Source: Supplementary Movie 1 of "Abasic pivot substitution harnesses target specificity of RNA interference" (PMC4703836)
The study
Small interfering RNAs can also act like microRNAs on unintended transcripts. The authors replace the nucleotide at position 6 of the guide strand (the "pivot") with a spacer that has no base, and test what this does to intended and unintended targets. The microRNA miR-124 is one of their test cases.

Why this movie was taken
It is the unmodified miR-124 condition in a set of three; the other two movies show miR-124 with the position 6 spacer and miR-124 with a 2'-O-methyl group at position 2. Mouse neuroblastoma Neuro-2a (N2a) cells were transfected with 50 nM RNA duplex and filmed on a Lumascope 400 with a 10x lens, one image every 20 min, from 26 to 86 h after transfection. Single grey-scale panel; no fluorescent marker is described. A red label prints the hour. The file opens with a graphic, not cells. No scale is given for the movie.

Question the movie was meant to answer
What happens to the shape and arrangement of N2a cells over time after transfection with unmodified miR-124?

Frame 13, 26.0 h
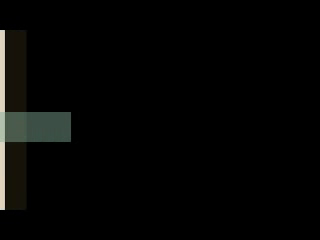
Neuro-2a cells are mouse neuroblastoma cells, derived from neural crest, that keep dividing but retain a latent neuronal programme. In culture they usually grow as rounded or short-branched adherent cells, and in other work serum withdrawal or retinoic acid makes them extend neurites built on microtubules and tipped by actin-rich growth cones. Here the stimulus is a miR-124 duplex. Once inside the cell, its guide strand is loaded into Argonaute, and the seed, roughly nucleotides 2 to 8, pairs with sites mainly in the 3' untranslated regions of many mRNAs, lowering their stability and translation. Known miR-124 targets include PTBP1, a splicing repressor, and SCP1, a component of the REST pathway; losing them favours neuronal splicing and gene expression. Position 6 lies within the seed, so the unmodified guide provides the reference for what intact seed pairing does to cell shape and arrangement.

The cells' state cannot be read yet, because this frame holds only the opening graphic. By 26 h after transfection, the duplex has probably been loaded and target mRNAs are falling, while stable proteins may lag behind. Whether any cells have already sprouted neurites must wait for the first cell image.

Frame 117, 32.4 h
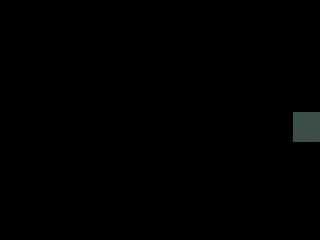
The cells are still unseen: the frames hold only a title card naming the N2a-miR-124 condition, which confirms that these are the cells given the unmodified guide. Nothing can be said yet about neurites, division or clustering. Because the title takes up frames, the hours worked out from frame number probably do not match cell time here. The earlier note's reading of the first frame as 26 h after transfection should therefore be set aside until the printed hour appears.

When cells do appear, the first image will be the baseline. If neurites are already present, some could reflect N2a's spontaneous outgrowth as well as early miR-124 action, so the informative signs will be processes that lengthen and persist, and whether cell numbers keep rising. Even then, linking such changes to seed pairing needs the position 6 spacer movie for comparison.

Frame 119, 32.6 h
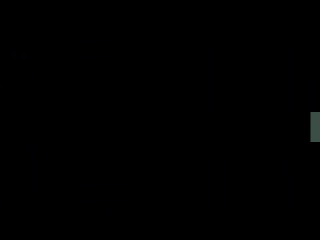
The N2a cells are still out of view: only the end of the title animation is leaving a dark field, so this interval says nothing about neurites, division, death or clustering. The darkness is not an empty dish or cell loss, and the advance from 32.4 to 32.6 h is not a measured stretch of cell time.

The first cell image will probably show a mixed population, because transfection delivers unequal amounts of duplex to different cells. In other work, small RNA effects also fade as dividing cells dilute the loaded guide, so cells that took up little miR-124 or kept cycling may stay rounded while their neighbours change. The response should therefore be judged by the share of cells that hold long processes, rather than by a few striking ones.

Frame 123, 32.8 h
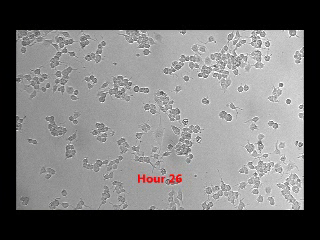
At 26 h by the printed clock, which replaces the frame-derived 32.8 h, most Neuro-2a cells still have the compact form of proliferating neuroblastoma, and only a minority have put out processes. Most bodies are round or polygonal and sit in clumps and short chains separated by bare substrate, an arrangement that probably reflects daughters staying attached to each other as well as cell-cell adhesion. Several isolated touching pairs could be recent divisions, though one image cannot prove it.

Some cells outside or at the rim of clumps carry thin processes, mostly about one or two cell bodies long, and one branches near its end. A flattened cell near the centre has much longer, fine extensions. These may be early miR-124 responses or spontaneous outgrowth. A few dark, granular cells may be dying, perhaps from transfection stress. This is the baseline against which elongation, persistence and cell number can now be judged.

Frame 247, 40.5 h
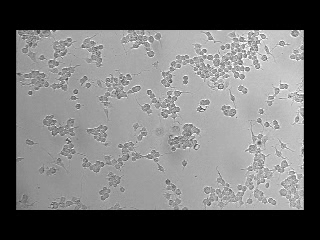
The Neuro-2a cells are now doing two things at once: a growing minority is polarising and keeping neurites, while many others stay compact, and at least some still appear to divide. At the upper end of the right-hand column, one cell raises a tapered process several cell bodies long and keeps it. Nearby, two cells outside the clumps become angular, with processes at two or more poles. Such persistence suggests microtubule support rather than brief actin protrusions, though no cytoskeleton is labelled.

Outgrowth is not uniformly stable: the flattened central cell's long extensions are no longer evident, leaving a broad, flat body. Another cell first grows a long process, then its body slides down it over about 3 h, touches a small cluster and moves back, so some processes probably also serve migration. That cluster had grown from two cells to about four, most simply by division. A nearby cell turned granular and is probably dying.

This fits an early, uneven miR-124 response, but spontaneous outgrowth remains possible. Counting one image per 20 min, this interval ends near 35 h after transfection.

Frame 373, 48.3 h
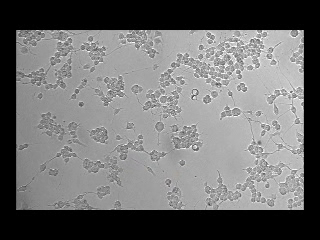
About 35 h after transfection, Neuro-2a outgrowth is shifting from single processes to links between clumps. The clock prints hour 32 early in this interval, but 28 images have passed since hour 26 and 36 follow before hour 48, so 36 was probably meant. In the right-hand network, thin neurites now join cells and clusters across bare substrate; at lower left, cells string out along a line toward the corner. Near the centre, a fine process from a small cluster reaches the large clump and is still there at the end. Persistent contact suggests microtubule-supported neurites held by adhesion, but synapses cannot be inferred.

Some clumps become more compact, probably as actomyosin tension and cell-cell adhesion outcompete attachment to the substrate, perhaps with neurites pulling too. The flattened central cell thickens into a large round body and holds a new process below it for several hours. A refractile granular pair becomes ring-like, probably dying.

Many cells remain compact, so the response is still uneven; a miR-124 cause needs the companion movies.

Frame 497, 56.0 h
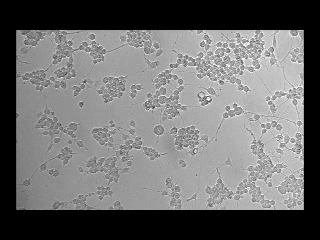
Neuro-2a cells are now elaborating neurites without having uniformly left the cell cycle, as hour 48 appears on the printed clock midway through this interval. From the small cluster right of centre, a process lengthens over several images into the open gap toward the large clump, consistent with growth-cone advance and microtubule extension. The thicker upper-left link and a long upper-right one persist, while other right-hand connections are rerouted, so the network is being remodelled as well as extended.

Division and outgrowth can also sit close together in one lineage: left of the large round central cell, a process-bearing cell appears to round up, become a pair, then give elongated, process-bearing daughters. An isolated round cell below the clump also becomes a doublet, probably by division. The large central cell remains undivided and rounder as its lower process shortens, perhaps a polyploid cell. The refractile pair swells into bubble-like rings, supporting death. MiR-124 is a plausible driver, but this movie cannot separate it from spontaneous outgrowth.

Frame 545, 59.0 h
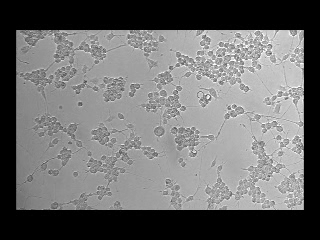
Neuro-2a cells are now using neurites as tracks as well as links, while some process-bearing cells still re-enter mitosis. At upper right, a cell at the rim of the big clump becomes spindle-shaped, and its body slides along the process to the right-hand cluster in about 3 h. This resembles the soma translocation of migrating neurons, probably driven by microtubule motors and actomyosin, so clumps exchange cells as well as contacts.

In the lower open gap, a triangular cell with processes rounds up, becomes a pair, and the daughters elongate within an hour, strengthening the earlier view that outgrowth here does not require leaving the cycle. Below the right-hand cluster, another elongated cell rounds up and then respreads, but no division is clear.

Links form and fail side by side. The process from the small cluster now meets a cell extending from the round clump, bridging the gap. On that clump's other side, the central chain lets go of its older link, which shortens to a forked tip, probably as tension outweighs adhesion. A thick, tapered neurite across the gap slims but keeps a fine shaft and tip. The large round cell remains undivided.

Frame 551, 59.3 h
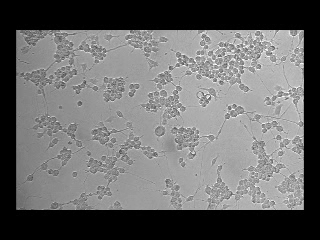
The Neuro-2a cells change shape quickly while their longer connections hold. Only one new image, about 20 min of cell time, appears here. A second spindle-shaped cell, not the one that slid earlier, has come out of the small cluster beside the big clump and now shortens into a round body on the upper-right link while its processes persist. This could be a pause in migration, with actomyosin drawing the body together, or rounding for mitosis; no division is visible yet. The process below it now bows, suggesting altered tension along the link.

Left of the large round cell, an isolated oval cell becomes spindle-shaped and points toward neighbouring cells, so outgrowth may still be recruiting cells. At the lower rim of the big clump, a flattened cell keeps the fine process it has already held for over an hour, so this is persistence rather than new outgrowth.

The right-hand network and the large undivided cell are otherwise much the same, so established neurites outlast rapid changes in body shape.

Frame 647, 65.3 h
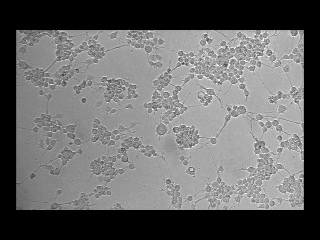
Around printed hour 60, which appears midway through this interval, Neuro-2a cells are still coupling division to outgrowth while new connections are laid across open substrate. Left of the large undivided cell, the isolated spindle-shaped cell rounds up, becomes a doublet, and its daughters then separate and regrow processes within about 2 h, still joined by a thin strand. A spindle shape is therefore not a commitment to leave the cycle. Mitosis probably dismantles interphase microtubules, and the daughters rebuild a polarised array.

In the lower open gap, a neurite with a swollen tip grows from the rim of the lower clump at roughly one cell diameter per hour, consistent with an advancing growth cone. It reaches the area beneath the bridge's linking cell and then stays in place. The central chain's thin process toward the lower cluster becomes a thicker, curved link, probably through microtubule growth, neurite bundling or both.

A refractile cell with a ring-like interior moves away from the round clump's lower rim while a thread trails back to the clump, possibly degenerating. The mixed behaviour still fits uneven miR-124 action or spontaneous differentiation.

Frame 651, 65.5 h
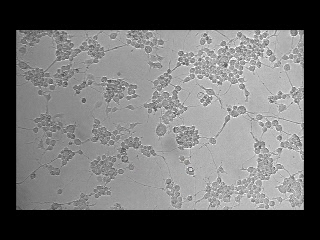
Over about 20 min of cell time, the Neuro-2a network holds while individual cells remodel around it. In the lower open gap, a small cell sitting beside the long, fine neurite spreads from a diamond into a spiky, multipolar shape with a new short process. This is probably actin-driven probing, since a single image cannot show whether the process will persist. The long neurite runs past this cell to the lower clump's rim, so which cell owns it is unclear.

On the link from the small right-hand cluster toward the round clump, the upper cell's body draws in to a teardrop while its thick process stays in place. Soma movement or local contraction could explain this, with microtubules probably maintaining the process. The faint process between the chain and the round clump, already there in the previous image, is still in place, so the link lost earlier may be regrowing.

The large round cell is still undivided. No division is clear in this step, which is too short to show that proliferation has slowed.

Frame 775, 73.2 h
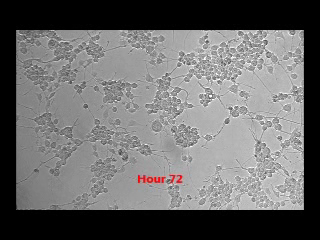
By printed hour 72, the Neuro-2a network is consolidating along a few persistent neurites while other contacts are exchanged. The faint process from the central chain toward the round clump has stayed for hours, so it counts as a regrown link. The curved link to the lower cluster also holds and gains short branches, probably through actin-rich sprouts invaded by microtubules. At the right rim of the clump above the large cell, a thicker arched process now joins two cells.

In the lower gap, the long fine neurite disappears near hour 67, but the formerly multipolar cell beside it gains another partner: a cell at the edge of the right-hand aggregate sends it a process, which straightens into a link lasting hours. One contact is thus replaced by another, probably under tension. Small cells fill the space between the large undivided cell's neighbouring clumps, nearly bridging them. On the right-hand link, the teardrop cell becomes dark and compact while its process persists, through contraction or early death.

The ring-like cell keeps moving, then loses its refractile centre while its body remains and settles against the lower clump, so it probably did not simply lyse or detach.

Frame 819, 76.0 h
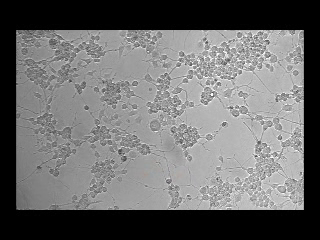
A process-bearing Neuro-2a cell divides while still tied into the network, as a bridge nearby fails. In the lower gap, the cell held by the straight link to the right-hand aggregate rounds up near hour 73 and becomes a doublet. One daughter stays beside the link; the other moves off within about an hour as a free, teardrop-shaped cell. Even a networked cell can therefore still be cycling.

On the right-hand link, the dark compact cell turns half refractile, loses its upper attachment midway through the interval and shifts slightly toward the round clump, still tethered by its lower process. Actomyosin pulling against weakening adhesion would explain the shift, and its granular look makes early death plausible.

Below the round clump, a side-by-side doublet turns into a short chain, its upper cell reaching the clump's rim. Neurite traction or migration probably adds such cells to clumps, so clump growth need not mean division alone. The clump left of centre extends a process into the gap, and beside the bright-spotted clump a flat cell's arched process lengthens and forks. The large round cell stays undivided, with a fine process still beneath it.

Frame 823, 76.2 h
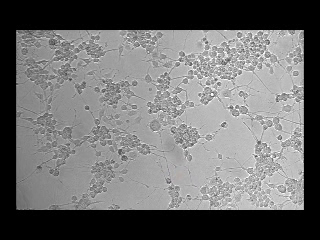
Over one image step, about 20 min of cell time, the Neuro-2a cells alter their bodies and neurite tips while the main network holds. In the lower right gap, the neurite from the big clump's edge no longer ends in its upward tip. Its end now bends toward a small isolated cell, which has shortened from a teardrop to a compact body. The neurite probably turned or replaced one branch with another, as actin-rich protrusions became favoured on one side; contact is not visible.

Below the right-hand chain, a wedge-shaped cell rounds while keeping its link to the clump below. The upper-right cell with branched processes also rounds, but its longest branches remain. Actomyosin contraction or early mitosis could explain either, and neither has divided.

The dark compact cell stays tethered to the round clump without clearly moving closer, so the pull inferred earlier is not continuing visibly. The large round cell remains undivided.

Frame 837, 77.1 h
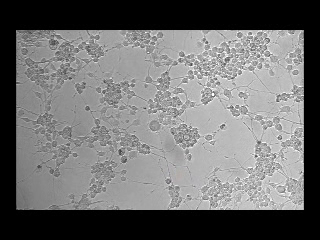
A free Neuro-2a cell now crosses the open gap on its own, so cells travel between aggregates without a visible link to pull on. The small isolated cell in the lower right gap, a daughter of the recent division there, elongates, covers about two cell diameters of bare substrate in an hour and becomes angular beside the cell that links the round clump to its dark compact neighbour. It ends near a curved process already lying there, so contact guidance could have steered it, with actin protrusion leading and actomyosin moving the body. It has come close to the aggregate, but firm attachment is not shown. It moved away from the neurite I had described as bending toward it, so that neurite did not capture it.

Migration and division continue together. At the edge of the clump left of centre, a round cell becomes a stacked doublet, probably by mitosis. Above the central chain, a triangular cell keeps its upward process and adds a sideways one. A flat cell beside the bright-spotted clump draws into an angular, pointed shape.

The dark cell's tether holds, and the large round cell remains undivided.

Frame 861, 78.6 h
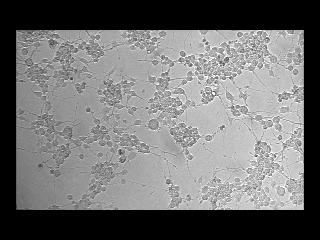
The free Neuro-2a cell leaves the aggregate it had approached, so nearness does not guarantee recruitment. The small angular cell beside the round clump's linking cell becomes a pale, changing shape that passes the dark tethered cell. By the end, a small angular cell with thin processes lies just below the right-hand cluster, almost certainly the same one. The route roughly follows the lost bridge, so leftover matrix or fine processes may have guided it, with actin protrusion leading and myosin pulling up the rear.

Beside the bright-spotted clump, the pointed flat cell becomes a spindle and parts from its own forked, arched neurite. The neurite stays out for about an hour without an evident cell body, then shrinks to a small bulb with its fork gone. Probably the soma moved away and left an unsupported process that collapsed, so even a branched neurite is not a lasting commitment. A rounded neighbour becomes triangular without a visible division, favouring temporary contraction over mitosis.

The dark cell's tether and the other main links hold, and the large round cell remains undivided.

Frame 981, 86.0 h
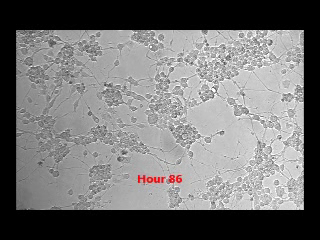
By printed hour 86, the Neuro-2a cells are joining aggregates through migrating cells as well as neurites. A cell emerges from the lower rim of the round clump, becomes a teardrop and moves outward while a fine process trails back. The central chain's neurite meets it and then holds as a curved link for several hours. Soma translocation by actomyosin and microtubule motors, with adhesion fixing the contact, could explain this; cargo exchange or synapses cannot be inferred.

Above, several elongated cells now line the gap between the clump left of centre and the middle clump, where mainly one process-bearing cell stood before, probably using that process as a track. The large round cell, still undivided, moves up against the middle clump, consistent with tissue-like cohesion.

Proliferation has not stopped. Near hour 83, at the left, an angular, spread cell rounds up for about an hour and splits into two cells that flatten and move apart.

Across the film, scattered compact cells became dense aggregates wired by long neurites, while some cells kept dividing almost to the end. This fits partial neuronal differentiation, but attributing it to the miR-124 seed requires the companion movies.

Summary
Neuro-2a cells are dividing neuroblastoma cells with a latent neuronal programme. In other work, miR-124 loaded into Argonaute represses many transcripts, including Ptbp1 and Scp1, and favours neuronal expression (PMC4070303). At printed hour 26, most cells were compact, in loose clumps and short chains, and a minority had short processes. By about 35 h, some cells polarised and kept processes several cell bodies long, while others probably divided. From then on neurites linked clumps (the clock prints 32 here, but the even 20 min image spacing puts it near 36). By hour 48 links were both lengthening and being rerouted, and between 48 and 60 cell bodies slid along them. Process-bearing cells still rounded, split and gave daughters that regrew processes, near hours 46, 54, 58 and 73; an angular, spread cell still divided near 83. From 60 to 86, some neurites thickened or branched, others broke, were replaced or collapsed, and migrating cells joined or left aggregates. By hour 86, dense aggregates were joined by many fine neurites. Adhesion, actomyosin tension and microtubule-supported outgrowth probably shaped this together; none was labelled.

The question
After transfection with unmodified miR-124, many N2a cells change from compact, mostly process-poor cells into process-bearing cells, and the population becomes compact aggregates connected by long neurites. Many cells inside the clumps remain round, so the response is uneven. The movie answers the descriptive question clearly for overall arrangement but only partly for individual cells, because crowding hides bodies and processes. The early processes at label 40.5 h (about 35 h of cell time), the links at label 59.3 h (about 56 h), the finer mesh at label 76.0 h (about 74 h) and the printed hour 86 image show it.

The companion movies sharpen this. Cells given miR-124 with the position 6 spacer also show some scattered processes early, but they grow into a nearly continuous sheet without a clump-and-neurite network; the covered area rises from roughly 56 to 88 per cent, against 46 to 67 per cent here. With the 2'-O-methyl guide, cells still form clumps and some long neurites, with cover rising from roughly 33 to 67 per cent. This supports a need for pairing at position 6, and in N2a cells the same spacer relieves repression of miR-124 seed targets (PMC6183071). Each condition is one field, starting densities differ, neurites were compared by eye and no control duplex is shown, so the cause is supported rather than proved.

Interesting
Process-bearing cells divide, and their daughters quickly regrow processes; one such cell was tied to an aggregate when it divided. Outgrowth may therefore precede cell-cycle exit, or these cells may have received little miR-124. I am confident of the sequence, not of its cause. Labelled duplex, a FUCCI cell-cycle reporter and lineage tracking would separate these.

A flattened cell with long extensions near the centre becomes a round cell about 1.7 times as wide as its neighbours. It shows no division, later has a fine process beneath it, and ends against the middle clump. It could be polyploid after failed cytokinesis, or senescent. Its size is clear, its origin less so. A live DNA dye, tubulin imaging and a senescence assay would test this.

Cell bodies move along neurites, and clumps tighten as links persist or break. One forked neurite collapses after its cell body moves away. Neurites may act as both tracks and tension cables. I am fairly sure of the movement, but the tension is inferred. Laser-cutting links and measuring recoil, then inhibiting myosin II or dynein, would test each role.

